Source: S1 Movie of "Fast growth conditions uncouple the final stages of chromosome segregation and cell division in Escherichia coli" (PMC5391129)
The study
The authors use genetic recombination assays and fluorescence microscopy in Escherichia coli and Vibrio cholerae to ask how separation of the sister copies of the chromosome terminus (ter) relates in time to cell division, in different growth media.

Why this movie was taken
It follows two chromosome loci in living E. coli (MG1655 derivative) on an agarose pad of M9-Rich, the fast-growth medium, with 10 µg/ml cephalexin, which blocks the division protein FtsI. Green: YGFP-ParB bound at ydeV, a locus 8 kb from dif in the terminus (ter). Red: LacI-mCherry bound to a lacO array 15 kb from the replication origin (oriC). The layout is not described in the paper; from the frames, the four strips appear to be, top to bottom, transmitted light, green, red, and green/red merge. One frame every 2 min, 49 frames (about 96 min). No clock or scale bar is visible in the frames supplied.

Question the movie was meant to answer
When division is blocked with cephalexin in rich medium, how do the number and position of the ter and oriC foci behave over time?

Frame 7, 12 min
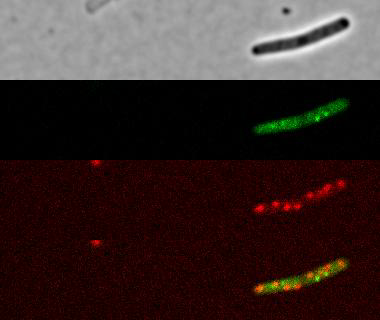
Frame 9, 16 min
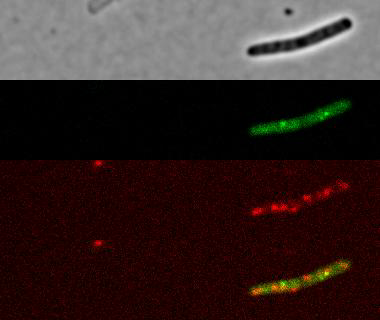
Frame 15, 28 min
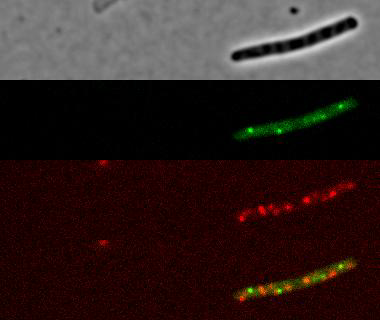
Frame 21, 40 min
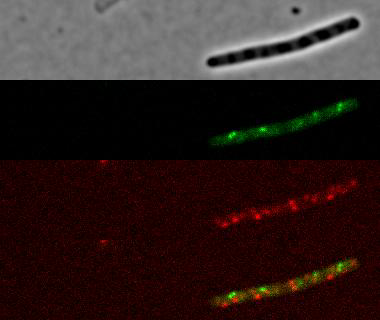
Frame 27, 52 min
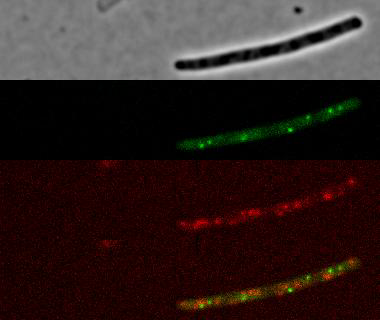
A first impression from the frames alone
The order of terminus duplication seems to reverse between rounds: late lineages go early next time. Seen: in round one the half facing the free pole resolves first (4 min) and the half at the stationary pole second (8 min). In round two the stationary-pole half leads (inner terminus 30 min, outer 44 min). The free-pole half lags (outer 48 to 52 min; inner doubled at 42 to 48 min, collapsed, and lastingly double only from 58 min). In round three the lead returns to the free-pole half. A descendant of that last inner terminus resolves by 72 min and the terminus at the free pole by 74 min, while the earliest round-two lineage takes until about 76 to 78 min. Intervals between resolutions therefore differ widely, from roughly 20 to 30 min in late lineages to over 45 min in the earliest. Inference: visible resolution is partly uncoupled from replication, so a terminus held together late can still be replicated on schedule next time. Alternatively, a cell-wide initiation clock resets the lineages. The notes say the spread does not grow, but not that the order flips. With one cell and so few lineages, chance is a serious alternative.

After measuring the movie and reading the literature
Terminus splitting order: apparent flip fits chance
In one undividing E. coli filament the copies of the chromosome end seem to split in opposite order from one round to the next, but the order depends on how a split is scored and cannot be told from chance in a single cell.

The decisive tests could not be made: there is no replisome marker, no z-stack and no second fast-growth filament. What follows rests on one cell and four lineages.

With division blocked, this E. coli filament duplicates its terminus in three rounds. The first reader proposed that the order flips: termini that split late split early next time. I straightened the cell, detected foci and assigned lineages. Part of the description holds. In round one the free-pole half splits first (2-4 against 8 min). In round two the inner terminus of the stationary half is first or tied first (30 min), and the free half follows at 40-44 min at first sight. In round three the first clear split, at 70-72 min, is a descendant of the free half's inner terminus.

The general rule does not hold up. The free-pole terminus is double at 74 min but reads as single at 76-88 min, so by lasting separation its lineage is among the last. The first reader applied different rules to different rounds. With consistent rules, the correlation between a lineage's time in round two and its daughters' time in round three is -0.55 to -0.95 at first sight, but +0.12 to +0.28 by two-frame separation; a by-eye variant gives -0.41. None of eight variants is significant. Well-separated pairs can read as one focus: 4 of 18 frames in one lineage, 3 of 11 in another, none in two others.

Some results lean the reader's way: leaders alternate L, R, L; all three first-sight variants are negative; and sister termini may resemble each other (p = 0.07 in one variant).

Unequal intervals need no memory. If rounds follow a cell-wide clock with independent scatter, a late split is followed by a short interval by arithmetic. The simulated null gives a median correlation of -0.96, so the test the reader suggested would pass without biology. Rounds are about one length-doubling apart and their spread does not grow. Clock and cohesion remain inferences, supported by known initiation synchrony and known delays between replication and visible splitting.

The source paper says ter sisters separate or not according to overlapping rounds. Its S8 Fig covers movie time only to 30 min; Figs 4 and 5 average dividing cells. S9 Fig could not be opened. The slow-medium movie has too few rounds. Searches found no direct precedent.

Verdict: early and late termini are seen in each round; reversal as a rule is not shown, and its cause is untested. The useful test is split time against previous split time across many z-stacked filaments with a replisome marker.

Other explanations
(a) True compensation between successive rounds of one terminus, about 0.05. For: r about -0.95 on first sight; L, R, L leaders. Against: 4 lineages, 1 cell, p >= 0.083, r positive under all four detector-only two-frame variants.
(b) Late-held sisters released by the next round's forks, about 0.15 as a contributor, compatible with the main reading. The source paper proposes that new rounds pull ter sisters apart. It would give short intervals after late release. No fork marker, untested.
(c) Focus or projection as the main source of scatter, about 0.3 (overlaps the main reading). For: false mergers in 2 of 4 pairs, LOo reading single again, single focal plane described for the paper's cell-cycle time-lapses. Against: none in the other 2 pairs; RI at 30 versus LI at 44 min exceeds a few lost frames.
(d) Unequal growth of the two halves, about 0.05. Against: the RI/LI midpoint stays at 0.48-0.53 of length from 22 to 64 min (foci were picked by fraction, so the check is weak).

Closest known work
Nearest: PMC5391129 (opened), same movie; ter separation depends on overlapping rounds and varies between cells. Left as new: only the order of lineages between rounds in one filament, which is not established here.
PMC3749930 (opened passages): delay from replication to visible splitting about 10 min at most loci, up to 30 min at some. Differs: normal cells, no lineages.
PMC7394560 (opened passages): MatP-, ZapB- and catenane-dependent pairing of sister ter. Differs: no filaments or successive rounds.
PMC5145175 (opened passages): origins of one cell initiate within a narrow window. Differs: no ter foci followed through lineages.
PMC6890467 (opened passages): initiation adder per origin. Differs: cell level, not termini within one filament.
PMC10657355 (opened passages): large cell-to-cell variation in ori/ter timing in slow growth. Differs: dividing cells.

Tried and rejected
Two-Gaussian fits: rejected, since foci that look single are also called double (e.g. RIo at 68-74 min). Interval-versus-t2 correlation: rejected, strongly negative under the null. My first two-frame >=6 px correlation (r = -0.41) mixed a by-eye LI time of 58 min with detector times; with the detector's 44 min it is +0.13 to +0.18. oriC peaks by half: too few resolved and too noisy to order initiation. Automated peaks in S2 Movie: too many noise peaks late on. Searches found no direct report of ter lineage order in filaments.

